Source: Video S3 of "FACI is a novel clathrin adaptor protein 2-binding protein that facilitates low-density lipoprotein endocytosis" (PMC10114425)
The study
The authors study FACI, a protein of about 115 amino acids abundant in liver and small intestine, asking which proteins it associates with, which parts of it set its location in the cell, and whether it has a role in endocytosis and cholesterol handling.

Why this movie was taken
It is part of a set testing FACI mutants. Live AML12 cells (mouse hepatic line) express a truncated FACI tagged with mEmerald (green) together with mCherry-AP2M1 (magenta), a subunit of the clathrin adaptor complex AP2. Top row: FACI-Δ2-68, which keeps Motif D (DxxxLI, resembling a known AP2 sorting signal) and Motif E (phosphoinositide-binding in earlier work). Bottom row: FACI-Δ2-82, which keeps Motif E only. Columns: mEmerald, mCherry, merge. TIRF microscopy images the bottom surface of the cells; the two colours are taken sequentially. The methods give a 2 s interval; the printed clock runs from 0 to 54 s. Scale bar 10 µm.

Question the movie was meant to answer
How is each truncated FACI distributed at the bottom surface of the cell over time, and how does this compare with AP2M1?

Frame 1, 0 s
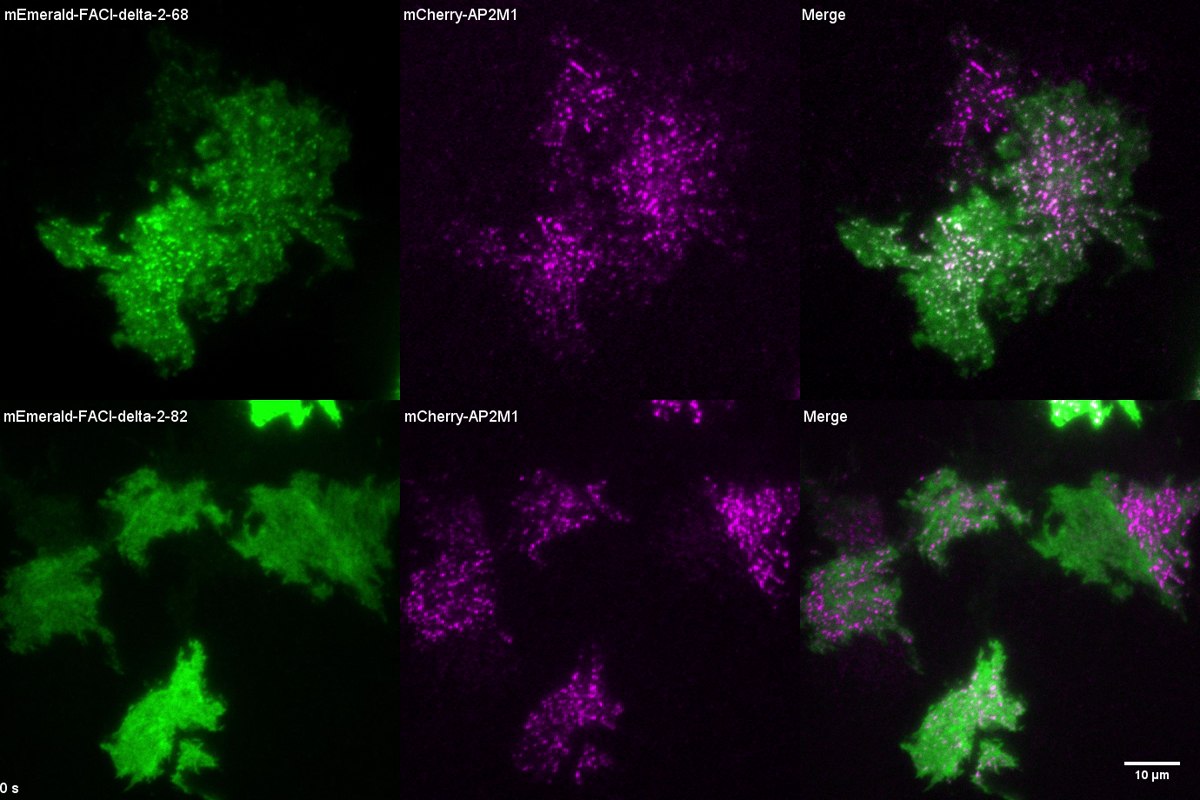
Clathrin-mediated endocytosis is at work on the lower plasma membrane of these hepatic cells. AP2 normally binds PI(4,5)P2 on the inner leaflet, gathers cargo by its sorting signals and recruits clathrin, so each AP2M1 spot probably marks a coated pit or a longer-lived patch of coat. In other proteins, acidic dileucine signals, which Motif D resembles, dock mainly on AP2's σ2 subunit [PMC3655264], whereas a phosphoinositide-binding stretch like Motif E could hold a protein on the membrane without placing it in a coat. The two truncations ask whether Motif D adds that placement.

At 0 s the two already differ. FACI-Δ2-68 lies across the membrane as a diffuse pool and also gathers into many puncta, most of which coincide with AP2M1, in the brighter lower cell and its neighbour alike. FACI-Δ2-82 still reaches the cell base but spreads almost evenly, with faint texture and no comparable puncta, although AP2M1 in those cells forms plentiful spots. Coats are therefore present, and this mutant is not visibly concentrated in them; pale merge spots in the brightest cell can come from AP2M1 lying over an even FACI layer. Expression varies between cells, and some AP2M1-rich cells carry little FACI. One frame cannot show whether the puncta turn over.

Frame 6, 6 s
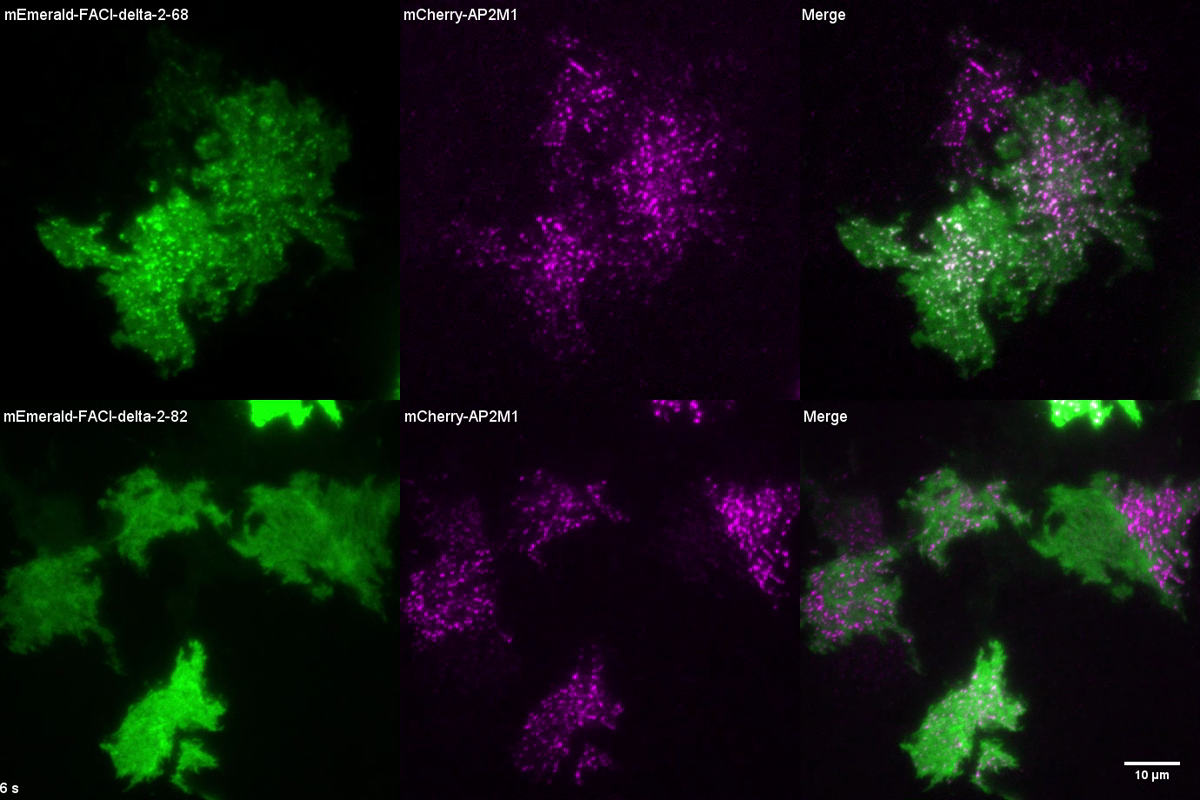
Over these 6 s the coats mostly hold in place, and each FACI truncation keeps its own relation to them. In the brighter FACI-Δ2-68 cell, most of the prominent puncta stay where they were, still paired with AP2M1 through successive time points. Moving vesicles that crossed coats by chance would probably drift apart within seconds, so this persistence strengthens the case that FACI-Δ2-68 is held at AP2 sites, plausibly through Motif D.

A few coats do end. Near the margin of the neighbouring cell, an AP2M1 spot that was bright at 4 s is gone at 6 s, and its FACI-Δ2-68 punctum has weakened by then. Such a sharp local loss, with surrounding spots unchanged, could be a pit pinching off and uncoating or a coat falling apart; AP2M1 alone cannot separate the two.

FACI-Δ2-82 remains an almost even layer and gathers no clear puncta over the AP2M1 spots. In one of its cells an AP2M1 spot is fading after 4 s while the FACI layer there does not fall, as expected if Motif E gives membrane attachment without coat placement.

No coat runs from assembly to loss within 6 s, which is short beside a mean pit lifetime of about a minute in other cells [PMC2731173].

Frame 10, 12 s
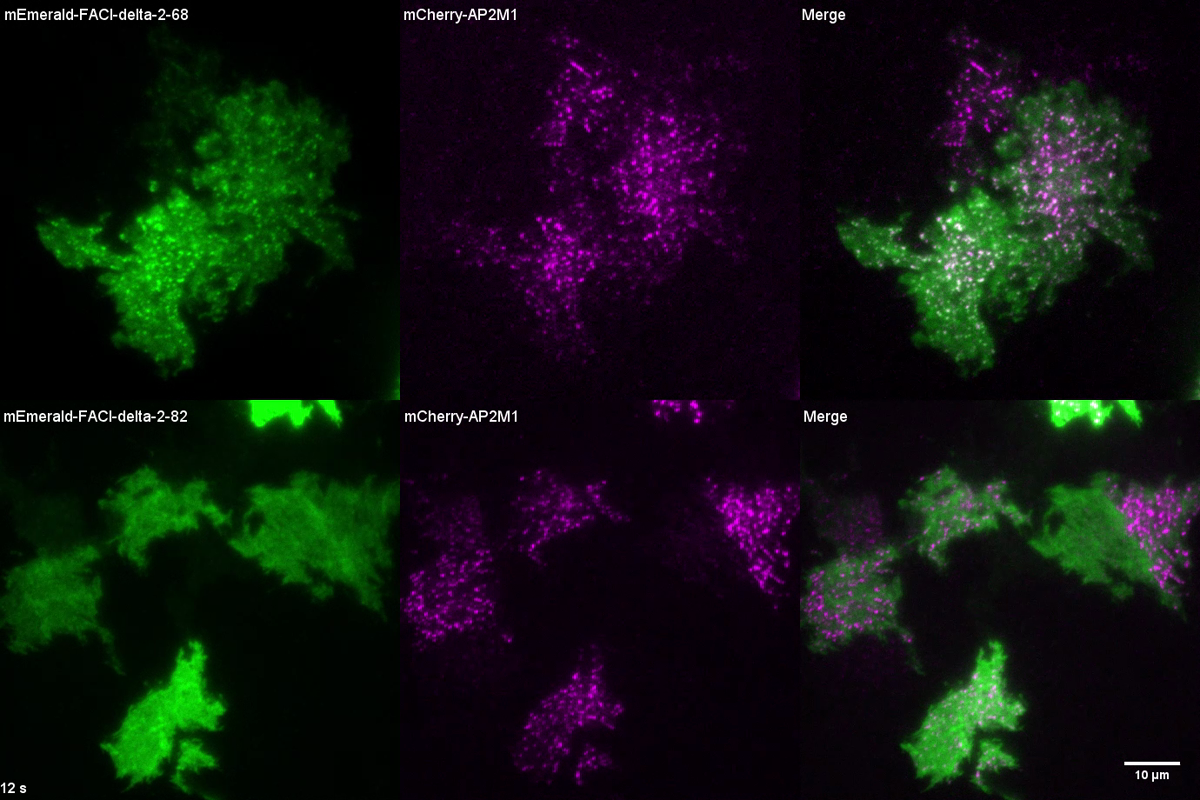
Little changes, and the stability itself is informative: by 12 s the prominent AP2M1 coats have stayed in place, and FACI-Δ2-68 has neither dispersed from them nor visibly depleted its diffuse pool. That fits a steady state in which coats retain some FACI molecules while the rest occupy the surrounding membrane, although exchange between the two cannot be measured here.

The neighbouring FACI-Δ2-68 cell still has AP2M1-dominated spots with weaker FACI, so coat loading probably depends partly on how much FACI the cell makes, as well as on AP2 abundance. In the low-FACI cell, a rod-like AP2M1 structure persists; it could be a long-lived flat coat or a row of unresolved pits.

FACI-Δ2-82 stays broadly even over AP2M1 spots that also persist, so its lack of puncta is not a momentary state. No coat shows a convincing complete cycle of assembly and loss.

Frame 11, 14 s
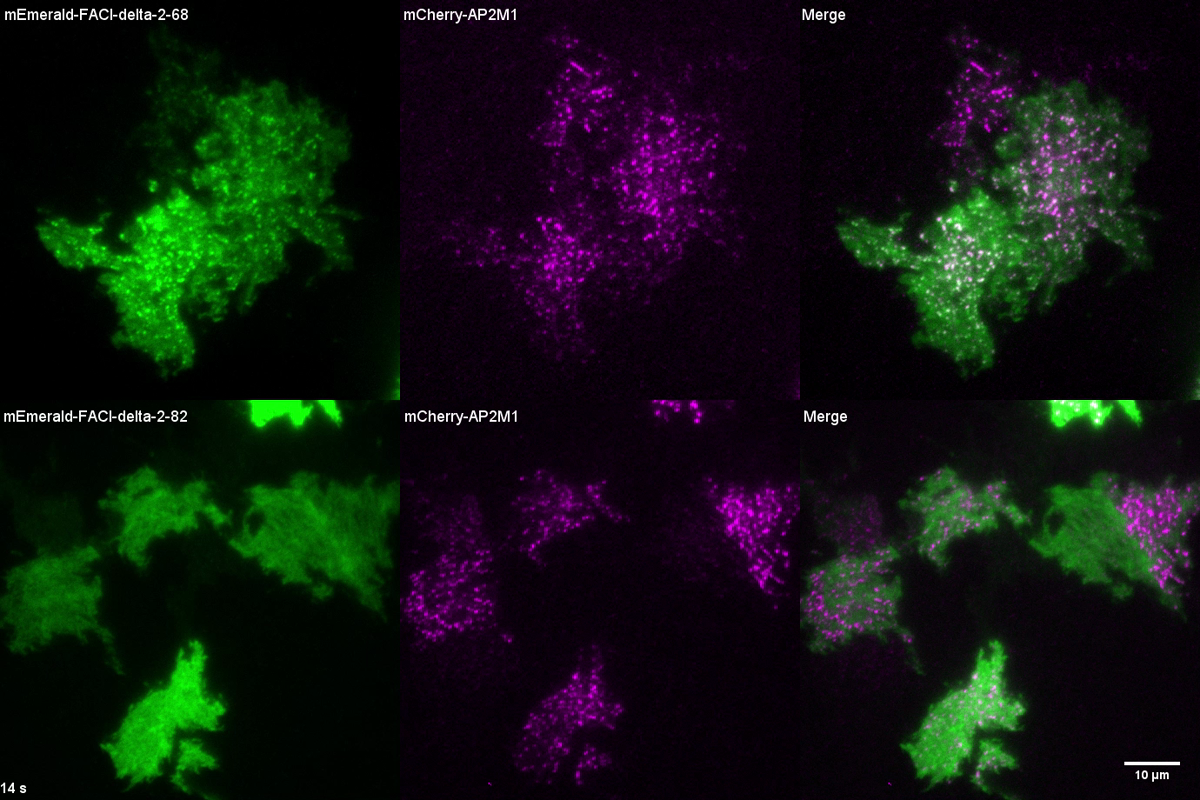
The coats and both FACI pools hold steady over these 2 s, with no prominent punctum clearly gained or lost. The whole FACI-Δ2-68 signal is brighter at 14 s by roughly a sixth, but puncta, diffuse layer and glow outside the cells rise together while AP2M1 does not. That points to illumination or exposure in this image, not to new recruitment to coats. FACI-Δ2-82 shows no such rise.

The brighter view shows FACI-Δ2-68 puncta extending into the side lobe of the bright cell and the outer parts of its neighbour. mCherry-AP2M1 is fainter there, yet most of the lobe puncta still sit on dim AP2M1 spots, so they are probably coats of the same kind, with less tagged AP2 in each or lying less deep in the TIRF field.

FACI-Δ2-82 shows fine streaks in the broad cell rather than coat-like spots. Folds in the lower membrane, or uneven closeness to the glass, could produce these without any selective binding. Its layer still does not reproduce the AP2M1 pattern, so Motif E alone still appears insufficient for visible concentration in coats.

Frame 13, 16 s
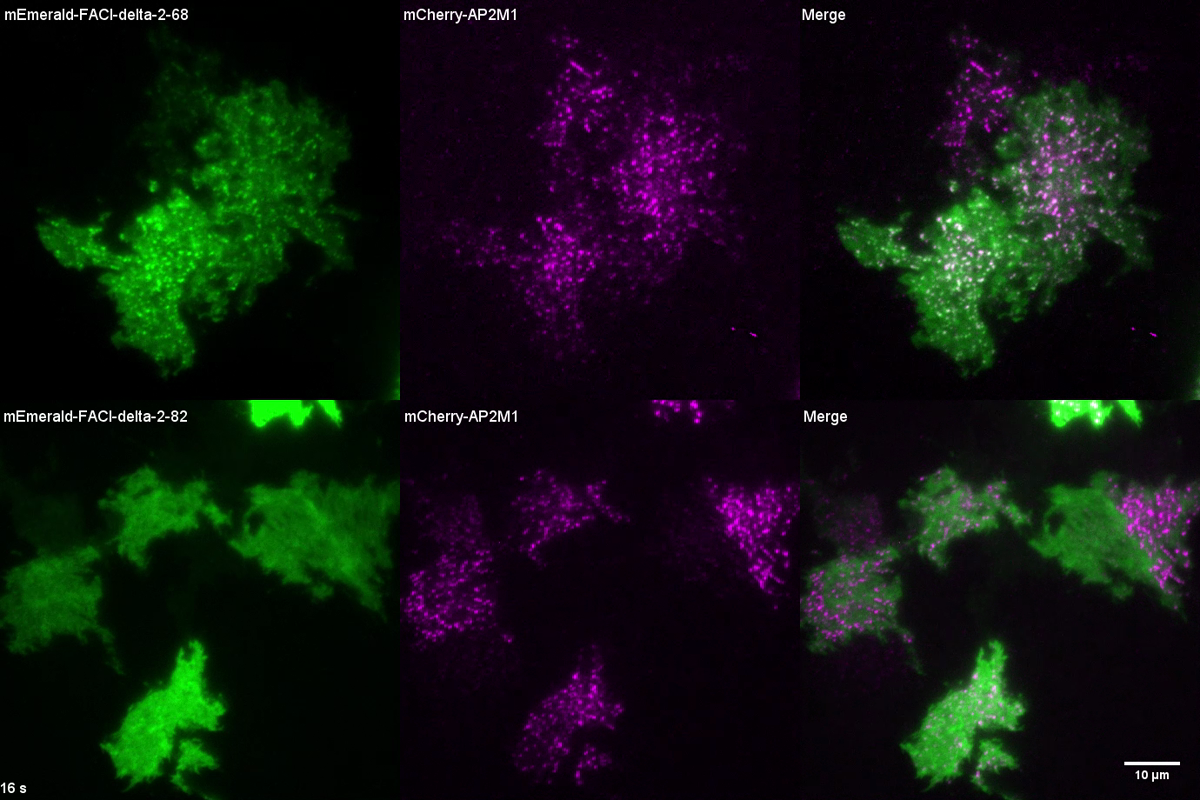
The endocytic coats mostly hold for another 2 s, and FACI-Δ2-68 stays with them. In the bright cell and its neighbour the same puncta reappear in the same places, including those in the side lobe, where they again sit on dim AP2M1 spots, so these too are anchored coats rather than passing vesicles. The FACI-Δ2-68 signal as a whole is back to about its 12 s level, puncta and diffuse pool together, so the brighter image at 14 s was not a wave of recruitment. In the part of the neighbour nearest the bright cell, one AP2M1 spot has lost about half its strength and its FACI-Δ2-68 punctum is weakening too, which may be a coat coming to its end.

In the broad FACI-Δ2-82 cell, the fine streaks look slightly fainter than at 14 s but keep the same pattern. The difference is within image-to-image variation, so it shows no change in the membrane or in FACI. Motif E alone still leaves the protein spread over the membrane without visible coat enrichment. The isolated mCherry specks outside the cells lack FACI and any visible cell beneath them, so they are not evidence of new coats.

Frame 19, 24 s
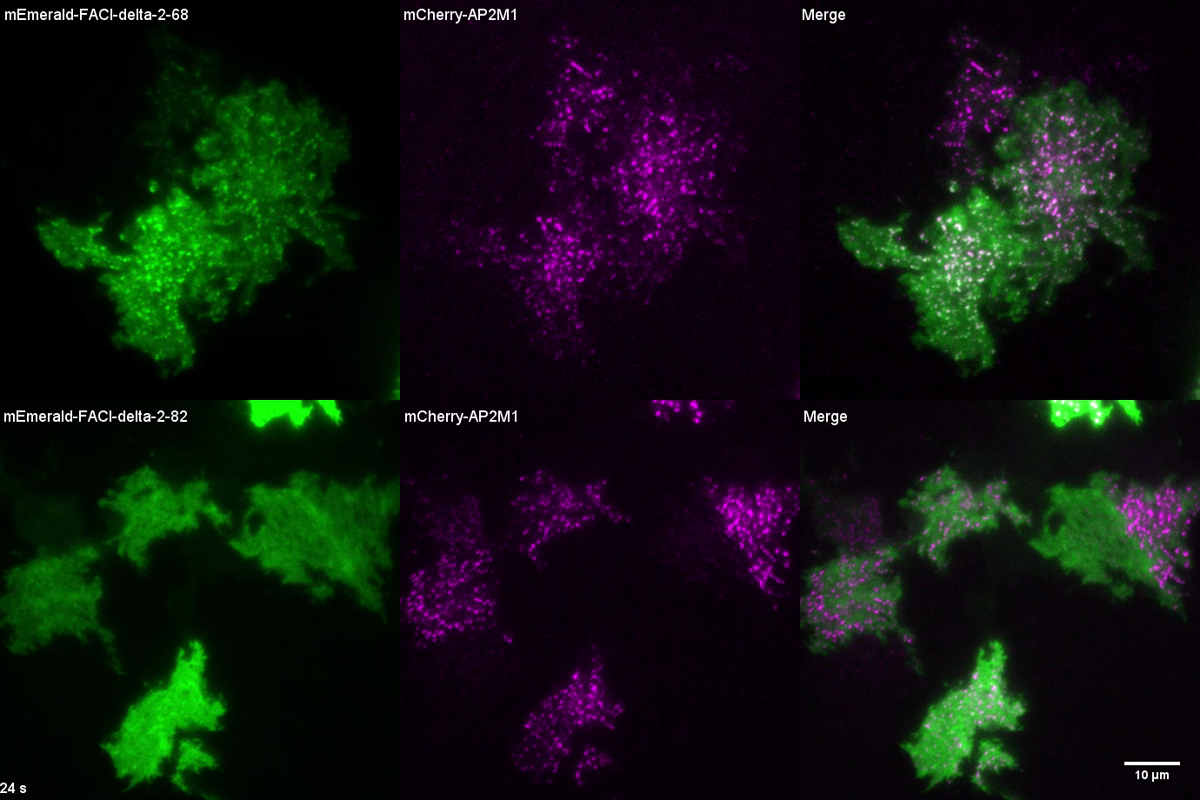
A minority of coats turn over during these 8 s, while most hold and keep their FACI-Δ2-68. In the dense part of the bright cell, an AP2M1 spot that was faint at 16 s strengthens steadily to 24 s, and FACI-Δ2-68 rises with it. At the outer edge of the neighbour a new AP2M1 spot appears from about 22 s, with only faint FACI-Δ2-68 so far. Nearby, the spot that was weakening at 16 s is gone, and its FACI-Δ2-68 punctum has gone too. Gain and loss at coats therefore move both proteins, as expected if FACI-Δ2-68 is held by the coat itself.

Most prominent puncta, and the rod-like AP2M1 structure in the low-FACI cell, keep their places, and many sites have now lasted the full 24 s, which fits slowly maturing pits or long-lived flat coats. The FACI-Δ2-68 layer is about 3% dimmer overall, puncta and diffuse pool together, so bleaching or focus is likelier than release.

FACI-Δ2-82 still forms an even layer with no visible enrichment at AP2M1 spots. In the broad cell, a FACI-poor patch roughly 3 by 4 µm near one edge is unchanged from 16 s. It is probably a gap in the footprint or membrane held off the glass, and does not resemble sorting into or out of coats.

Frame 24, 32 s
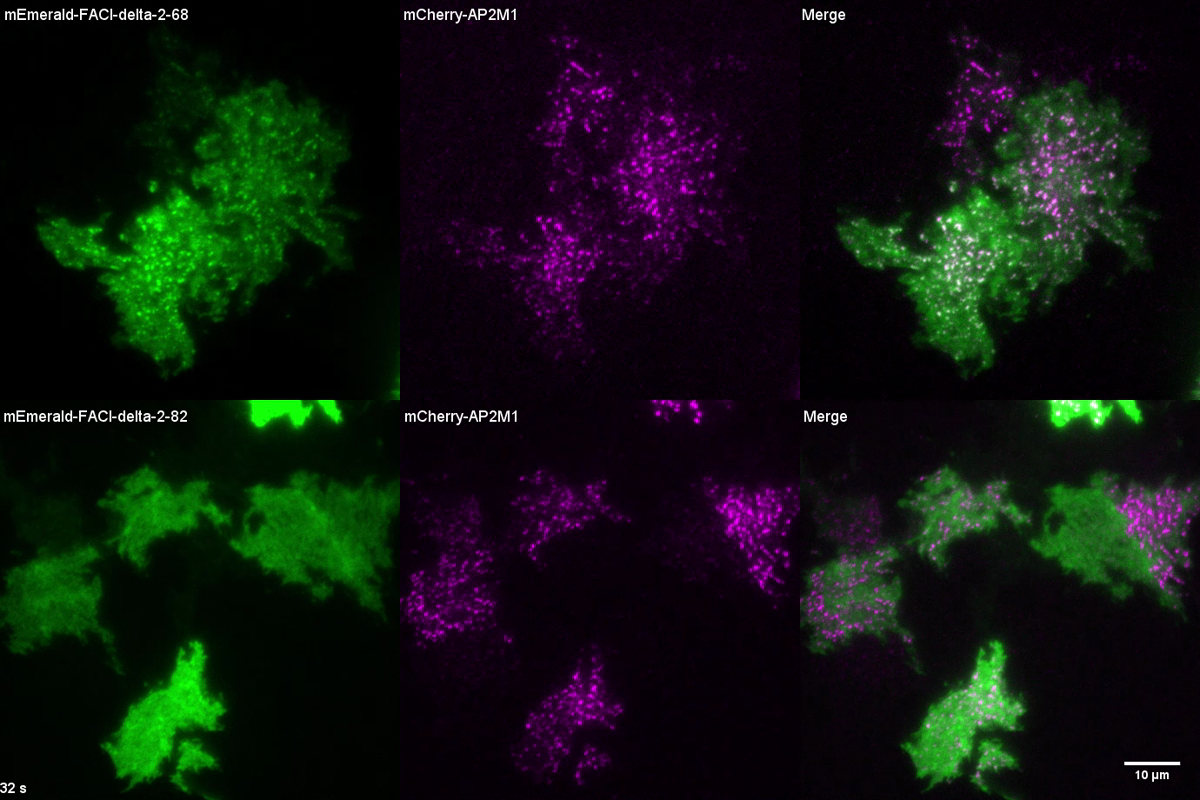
Coats at different stages sit side by side, and FACI-Δ2-68 follows them. At the outer edge of the neighbour, the AP2M1 spot that had just appeared by 24 s strengthens to 32 s, and a FACI-Δ2-68 punctum, barely visible at 24 s, is now plain on it from about 28 s. That coat is loading FACI as it assembles. In the bright cell another AP2M1 site dims, and the FACI-Δ2-68 on it falls in parallel. Neither change affects the surrounding spots, so focus is not the cause.

The main clusters of puncta in the bright cell, still overlapping AP2M1, can be followed through these 8 s, and the rod-like AP2M1 structure persists in the low-FACI cell. Many sites have lasted the full 32 s. In other cells pits average about a minute and flat plaques several minutes [PMC2731173], so this does not by itself identify flat coats.

FACI-Δ2-82 remains an almost continuous membrane layer that does not reproduce the AP2M1 pattern, even where coats are dense. In the broad cell, the FACI-poor patch keeps its place and outline, which makes a passing focus change an unlikely cause. A gap in the cell's footprint or membrane held off the glass fits better, and neither implies sorting.

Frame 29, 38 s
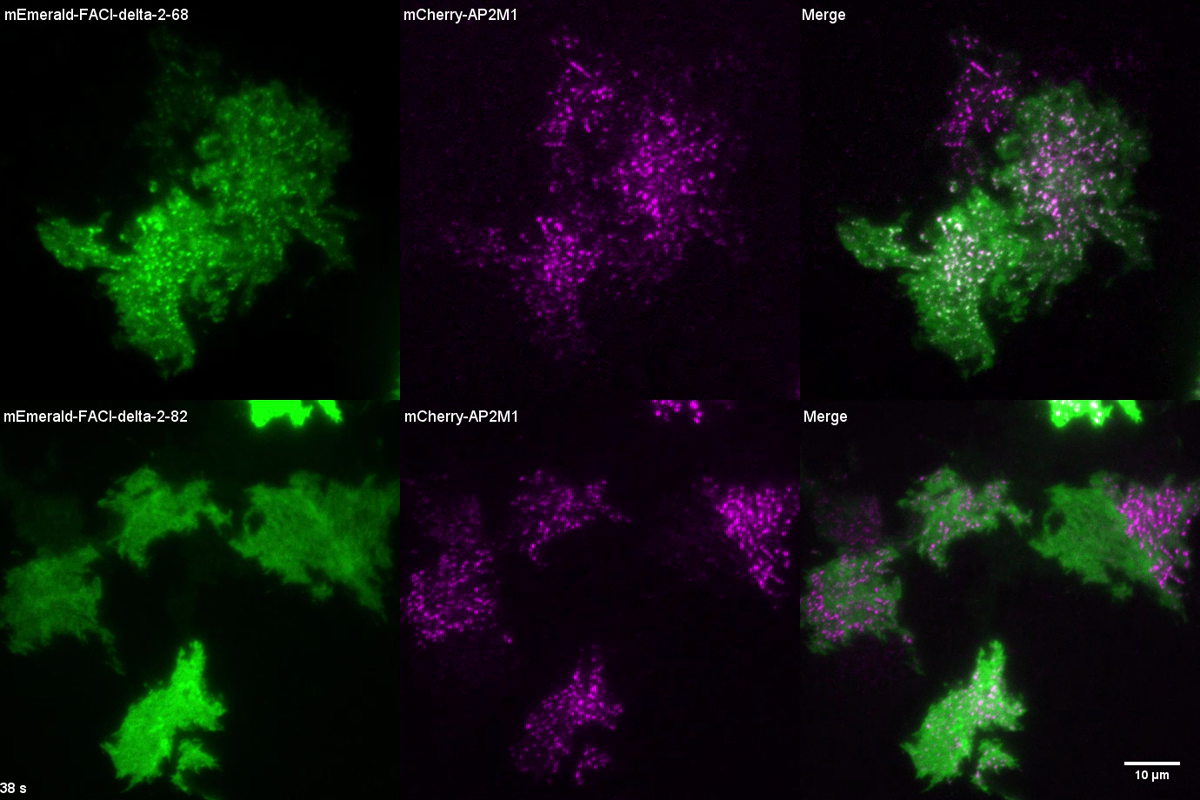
Individual coats keep ending and starting while the main population stays, and FACI-Δ2-68 remains concentrated at it. In the neighbour, a bright AP2M1 spot that had begun to dim by 32 s is gone at 38 s. Another in the same cell, at the side nearest the bright cell, had grown over the first half of the movie and now fades, with its FACI-Δ2-68 weakening more slowly. Neighbouring spots stay put, so these are local losses; uncoating after uptake and disassembly in place look alike in AP2M1. The main clusters in the bright cell keep their places and AP2M1 partners, and the rod-like AP2M1 structure persists in the low-FACI cell. AP2M1 is slightly weaker in both sets of cells, a small shared fade that fits mCherry bleaching rather than coats coming apart together.

FACI-Δ2-82 still forms a nearly even layer that ignores the AP2M1 pattern. In the middle cell of this set a new AP2M1 spot builds up between 34 and 38 s, yet no FACI-Δ2-82 punctum forms on it. Coat assembly in these cells therefore proceeds without visibly gathering this mutant. The FACI-poor patch in the broad cell is unchanged, including its thin outer rim.

